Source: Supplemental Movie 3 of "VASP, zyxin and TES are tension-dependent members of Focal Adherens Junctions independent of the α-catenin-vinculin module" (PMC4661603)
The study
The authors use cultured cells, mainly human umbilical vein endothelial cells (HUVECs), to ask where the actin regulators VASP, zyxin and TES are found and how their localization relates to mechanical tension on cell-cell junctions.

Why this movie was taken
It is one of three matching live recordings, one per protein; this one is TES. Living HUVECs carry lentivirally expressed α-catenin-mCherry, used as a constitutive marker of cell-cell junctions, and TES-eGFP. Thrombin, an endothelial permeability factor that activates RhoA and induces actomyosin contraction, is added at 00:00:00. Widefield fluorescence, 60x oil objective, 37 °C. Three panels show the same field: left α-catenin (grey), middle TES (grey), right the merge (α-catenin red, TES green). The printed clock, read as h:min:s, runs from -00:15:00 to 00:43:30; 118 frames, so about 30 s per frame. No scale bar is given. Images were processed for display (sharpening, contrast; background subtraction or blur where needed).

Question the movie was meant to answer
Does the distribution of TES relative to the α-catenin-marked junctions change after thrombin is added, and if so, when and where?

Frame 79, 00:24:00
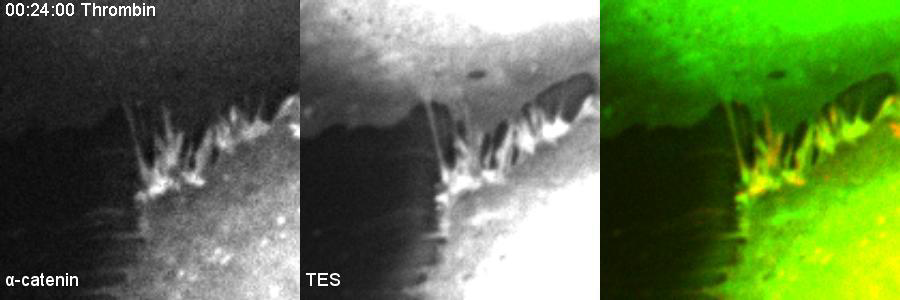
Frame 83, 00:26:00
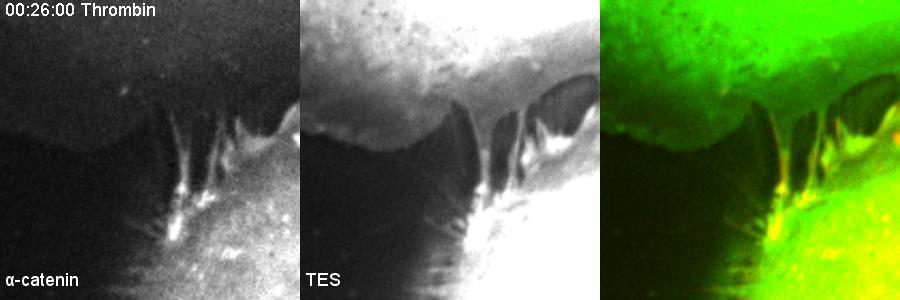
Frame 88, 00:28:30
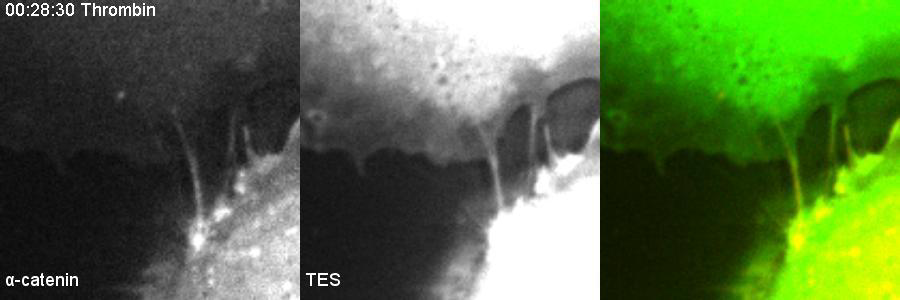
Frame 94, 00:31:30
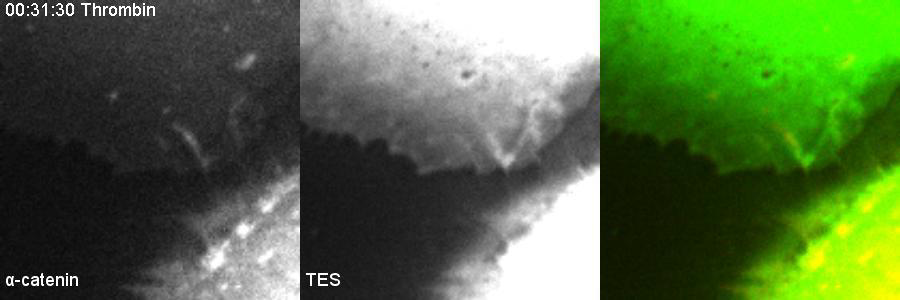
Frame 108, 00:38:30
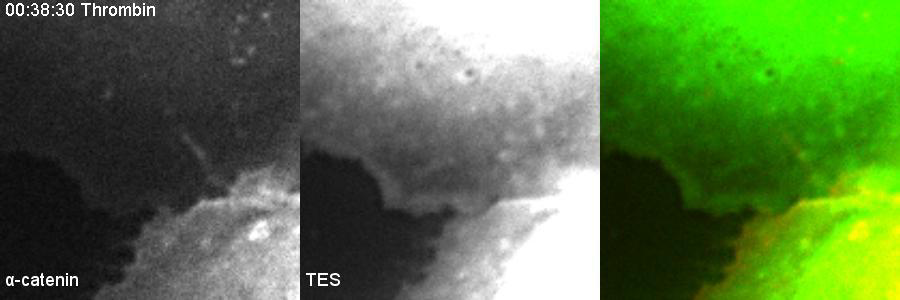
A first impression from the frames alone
Torn adhesion material rich in α-catenin-mCherry stays on the cell that expresses little of it. The upper cell has much weaker α-catenin-mCherry than the lower cell, yet after rupture a spot (from about 00:25:00) and later a distinct line (from 00:31:30, still visible around 00:40:00) lie over the upper cell. The label could be the upper cell's own α-catenin concentrated at adhesions, or lower-cell membrane and cytoplasm torn off while still bound by cadherin. The second would be force-driven transfer between endothelial cells, like cadherin trans-endocytosis described elsewhere (established knowledge). The movie cannot assign ownership, but the expression difference makes this worth testing.

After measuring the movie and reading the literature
Snapped junction tethers leave α-catenin over one cell
In one recording of two thrombin-treated blood-vessel cells, three strands joining them broke and each left a piece labelled with the junction protein α-catenin over the same cell, two lasting nine minutes or more, but the movie cannot show which cell the pieces came from.

The test that would settle this finding, label carried by only one of the two cells, is not possible in this movie; transfer between cells is therefore untested. What is seen is narrower: at one junction, 3 of 3 tether breaks that could be followed left α-catenin over the upper cell. Two remnants last nine minutes or more; the third is clear for only a few minutes.

The first is a spot that appears at the upper edge when the strand vanishes (frame 80), at contrast 47-60 where the box held 5-13 before; empty cytoplasm never exceeds 12 on a comparable filter. The second is the long tether, broken between frames 93 and 94. About half its summed α-catenin stays above with undiminished peak contrast, until the new junction absorbs it. Bleaching does not explain the later fading.

The upper lamella spreads across the tether before rupture, while the bright segment slides toward the upper cell. So "lies over the upper cell" is partly overgrowth or recoil, and uptake is not shown.

TES drops from about the α-catenin level to one fifth of it on the line's bright segment within about a minute. But TES persists near the torn tip, the hooked remnant stays TES-bright and the spot is too noisy to judge. TES loss is thus part of 1 of 3 remnants, by unbinding or by mixing of soluble protein.

Ownership stays open. The lower cell is redder in bulk and in most lamella boxes, and the bright segment came from its side; I give a lower-cell contribution about 45%. Against it, a strip along the thin lower edge was no redder than the upper cell, the tether had already dimmed from 102 to about 50 before breaking, puncta as bright as the spot existed on the upper side before thrombin, and anything kept by the lower cell is buried in bright signal. The upper cell's own adhesion is nearly as likely (40%).

None of four sister movies holds a clean, framed break. The source passages, Figure 3D and supplement text do not mention remnants; the figure stops at 10 minutes.

Force-dependent transfer of VE-cadherin complexes between HUVECs was proven with two colours in 2014 (PMC3946293), and thrombin-induced tubes are known (PMC5953990). Only the setting, tether rupture during gap formation, would be new. Two-colour mosaics with thrombin would decide it.

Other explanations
1. Upper cell's own adhesion or retraction fibre (about 40%). For: the tether is continuous in TES with the upper lamella; α-catenin concentrates at adhesions; puncta of contrast 20-59 existed on the upper side before thrombin, as bright as the spot; the thin-edge measure gives no expression gap. Against: bulk expression difference, and the bright segment arriving from the lower side (explicable by recoil).
2. Lower-cell retraction fibre on the glass, overrun by the upper lamella, with no adhesion or uptake (about 12%). For: the lamella advances over the line, which then stays within a few pixels over frames 94-102. Against: the bright segment moved just before rupture.
3. Unrelated vesicle or lysosomal mCherry (spot about 10%; line under 3%). For: red-only granules are common in the sister movies. Against: the spot appears in one frame at the torn end.
4. Noise, bleaching, drift or splice (under 2%): checks.
TES loss from the line's bright segment: tension-dependent unbinding, or soluble TES mixing into the lamella. Cause untested; TES kept near the torn tip and on the hook counts against a general loss.

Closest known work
Nearest, opened by passages: PMC3946293. Two-colour HUVEC co-cultures show VE-cadherin trans-endocytosis, including with α-catenin-EGFP-expressing cells, with β-catenin, p120 and cytosolic EGFP carried over; inhibited by blebbistatin and absent with α-catenin-ΔVBS. Same: force-dependent passage of junction material between HUVECs. Differs: vesicles pulled from junctions, with ownership proven. Left as new: only the setting, remnants after thrombin tethers snap, and here ownership is untested.
PMC4947187 (opened by passages): asymmetric FAJs, α-catenin-mCherry and a thrombin movie, donor/acceptor assay for 'exo-endocytosed' VE-cadherin; no rupture remnant in the passages read.
PMC5953990 (opened by passages): thrombin induces thin membrane tubes between HUVECs as cells part; no junction remnant after breakage in the passages read.
PMC5557494 (not opened; abstract): cross-over endocytosis of claudins in double-membrane vesicles.
PMC8110786, PMC13404086 (not opened; abstracts): asymmetric leader-follower endothelial junctions.

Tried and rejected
Assigning the remnant by red/green ratio: the cells differ, but both proteins enrich at adhesions, so the tether ratio does not name an owner. Summed intensity across the break: about half retained, equally compatible with a one- or two-cell tether broken mid-length. Remnants on the lower cell: not testable, too bright. Y-27632/TES movie as a natural mosaic: fragments cannot be assigned. General claim that torn pieces lose TES: dropped, since it holds for part of 1 of 3 remnants.

